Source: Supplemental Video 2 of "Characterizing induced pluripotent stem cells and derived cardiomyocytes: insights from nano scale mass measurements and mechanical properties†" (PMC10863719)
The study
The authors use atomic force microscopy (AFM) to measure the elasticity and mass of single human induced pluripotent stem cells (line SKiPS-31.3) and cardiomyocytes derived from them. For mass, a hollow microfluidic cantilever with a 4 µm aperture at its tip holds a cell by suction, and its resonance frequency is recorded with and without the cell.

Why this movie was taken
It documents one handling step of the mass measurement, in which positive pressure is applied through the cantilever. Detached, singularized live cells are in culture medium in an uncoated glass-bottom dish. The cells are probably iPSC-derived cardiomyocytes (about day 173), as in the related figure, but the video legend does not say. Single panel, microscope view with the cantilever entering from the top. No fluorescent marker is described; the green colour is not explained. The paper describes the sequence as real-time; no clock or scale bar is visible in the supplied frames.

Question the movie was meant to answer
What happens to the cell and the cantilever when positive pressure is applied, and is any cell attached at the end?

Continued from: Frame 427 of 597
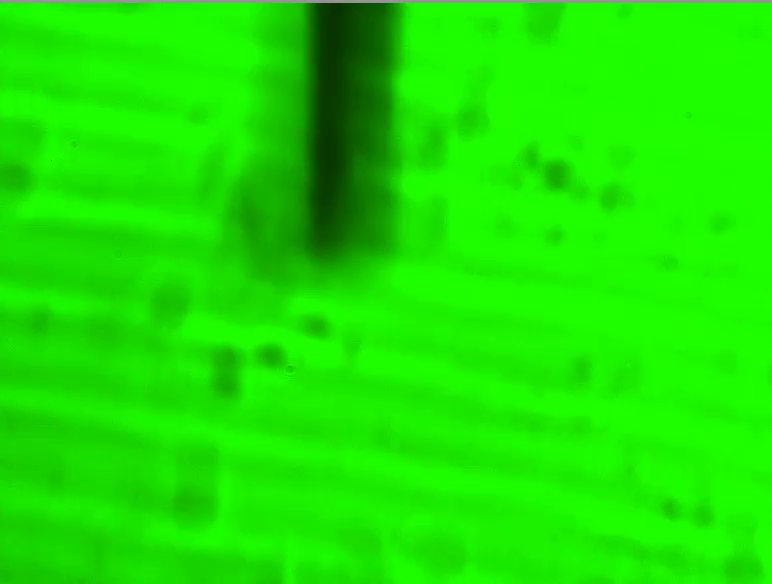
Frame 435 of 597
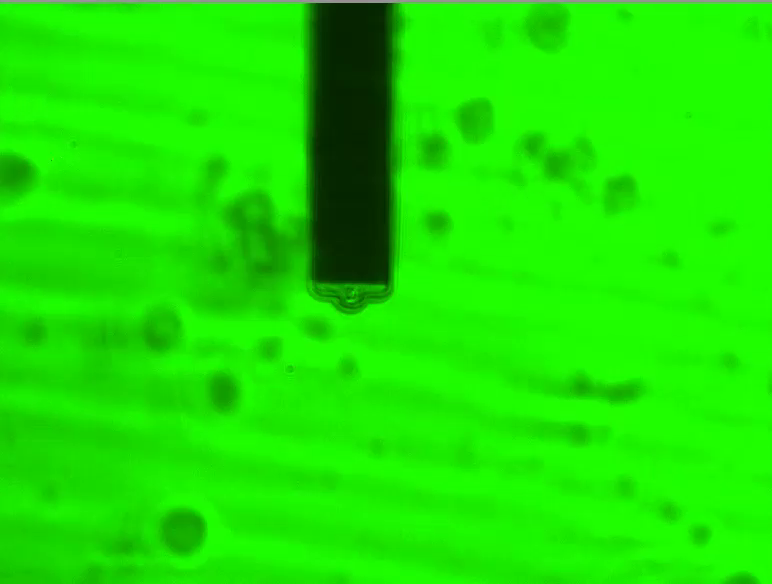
The captured cell has probably come off the cantilever. The tip is back in focus, and no rounded, granular cell bulges beyond it; the faint outline that rode on the shaft can no longer be made out either. Adhesion probably failed while the cantilever was out of view, through outflow, drag during withdrawal or both, but the moment of release was not seen. A flattened remnant or membrane residue hidden by the opaque shaft cannot be excluded. The small end projection again looks like the cantilever's own tip.

The bulge beside the shaft now resolves into an irregular clump of cells and debris, separate from the shaft and apparently below it. It is probably the clump seen at frame 415, so that clump has not dispersed.

Nearby resting cells regain smooth, rounded margins after moving another half to two-thirds of a cell width away from the cantilever's entry side, so the returning cantilever causes no visible lysis or lasting deformation. The patch now lies one to two cell widths from where it was at frame 371, and its spacing has changed: individual cells are displaced by clearly different amounts. These loosely settled cells were therefore not carried as a rigid sheet, and local flow probably shifted some of them.

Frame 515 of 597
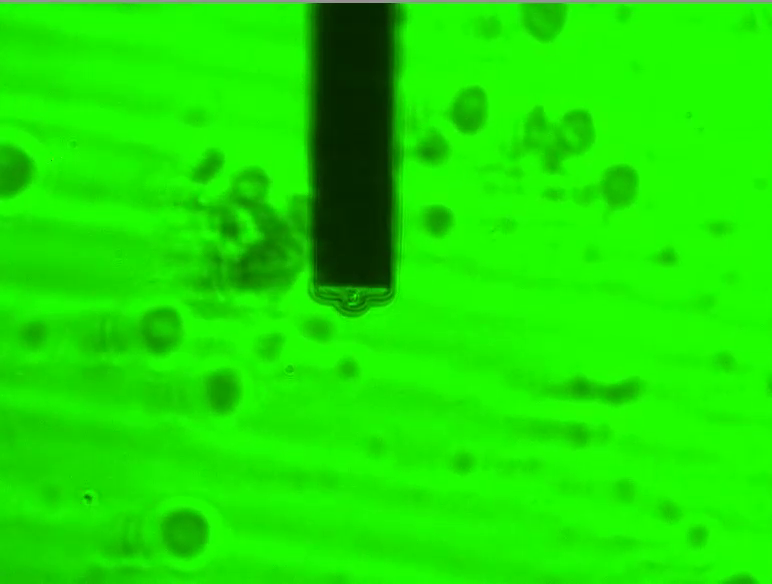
The cantilever still carries no visible cell, which strengthens the case that the captured cell came off out of view. From frame 435 to 515 the focused end shows only its own small projection, with no granular bulge and no faint outline on the shaft. A cell sliding back from the underside would probably have shown by now, though a thin membrane residue could stay hidden.

The resting cells stay rounded as their margins sharpen. Those toward the cantilever's entry shift that way by up to about a third of a cell width by frame 451, fall back slightly, and then nearly all hold still. The small bodies just beyond the aperture barely move, so a strong outward jet there is unlikely, though a weak outflow is possible.

The clump shifts the same way, by about half a cell width, before it settles and sharpens. It shows a ringed, rounded cell at its edge and irregular material with gaps. It is probably cells and debris stuck together; DNA from lysed cells may act as the glue, but nothing here reports it. No cell visibly contracts, but the recording updates too rarely to exclude beating.

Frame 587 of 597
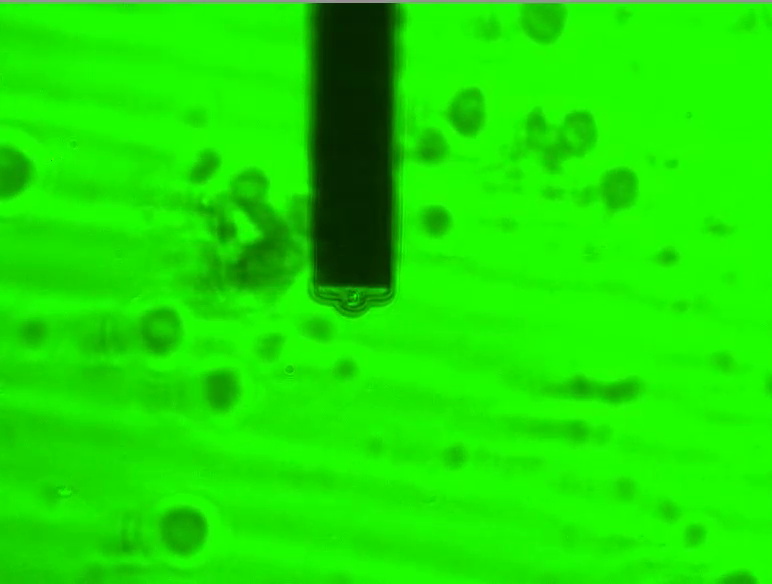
The captured cell still has not reappeared on the cantilever, so the movie most likely ends with a tip free of any visible attached cell. The focused end keeps its small, constant projection, with no granular bulge and no outline on the shaft. Adhesion that outlasted the first push therefore seems to have been reversible, though the frames show neither the moment of release nor whether pressure caused it. Thin membrane residue could still alter the cantilever's mass; only its resonance frequency could test that.

The resting cells stay rounded and move very little. A few small bodies creep slightly and a fine particle far from the tip drifts slowly, as weak currents would produce, while the bodies just beyond the aperture barely move, again giving no sign of a strong jet. The gap inside the clump looks clearer, probably through slight settling or a focus change. Nothing visibly lyses, spreads or contracts, but viability remains untested here.

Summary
Suction presses a cell's membrane against the 4 µm aperture while cortical tension resists its being drawn in; positive pressure should reverse this. Nonspecific adhesion to the cantilever is a second hold that pressure at the aperture may not break. The movie is consistent with both. The cell stayed seated through frame 76, slid outward at frame 77, swung to one corner of the tip by frame 82, rounded it between frames 90 and 94, and lay across the shaft by frame 107. A faint, cell-sized outline remained there until the cantilever left view, slipping toward the tip by about a sixth of a cell width between frames 283 and 325 and shifting with the cantilever by frame 371.

The cantilever was gone by frame 380. The resting cells were then carried about three cell widths toward its entry side, and were brought back by frames 414–418, when the original patch lay near its former place. The cantilever returned by frame 426 and was in focus by frame 434, with neither bulge nor outline through frame 587. Neighbours stayed rounded, without visible lysis, but their spacing changed during the excursion.

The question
The movie answers this partly. The authors' legend says that positive pressure releases the cell, and that the cantilever is then lifted and brought back into focus to check that the cell is gone. The visible sequence begins that way: the cell was unseated at frame 77 and had rolled onto the shaft by frame 107. It was not visibly free of the device before lifting, since the outline on the shaft persisted to the last view of it. The cantilever showed no lasting change in shape; it shifted slightly between frames 363 and 371, then was withdrawn and returned. At the end no cell is visibly attached (frames 435, 515, 587), and that part is fairly clear. In the companion capture movie, a held cell bulges past the tip.

The frames do not show the pressure, the moment of complete release, or whether outflow or drag during withdrawal caused it. A thin membrane residue or a remnant hidden by the opaque shaft remains possible.

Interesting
First, the cell apparently clung to the shaft after leaving the aperture, and slipped slowly. Its surface proteins and glycans may bind the cantilever, making adhesion the limit on release; in other work, mammalian cells stuck to such cantilevers even with an anti-fouling coating (PMC3527581). I am confident of the outline and moderately confident of adhesion, since weak flow could also have held the cell there. Test by comparing passivated and bare cantilevers, with a membrane dye and resonance frequency to detect residue.

Second, neighbours and debris crept mostly toward the tip between frames 161 and 371, and the cell on the shaft slipped the same way; later, neighbours returned with altered spacing. This could reflect weak suction, convection or flow stirred by the cantilever, and shows how loosely cells sit on uncoated glass. The creep is clear, its cause uncertain. Test with tracer beads and logged pressure, with and without the cantilever.

Third, a clump beside the returned cantilever (frames 435–587) combines at least one ringed, rounded cell with irregular material. DNA or matrix may bind cells and debris, biasing which cells can be captured singly. I am confident of the clump, not of its composition. Test with viability and DNA dyes, and DNase treatment.

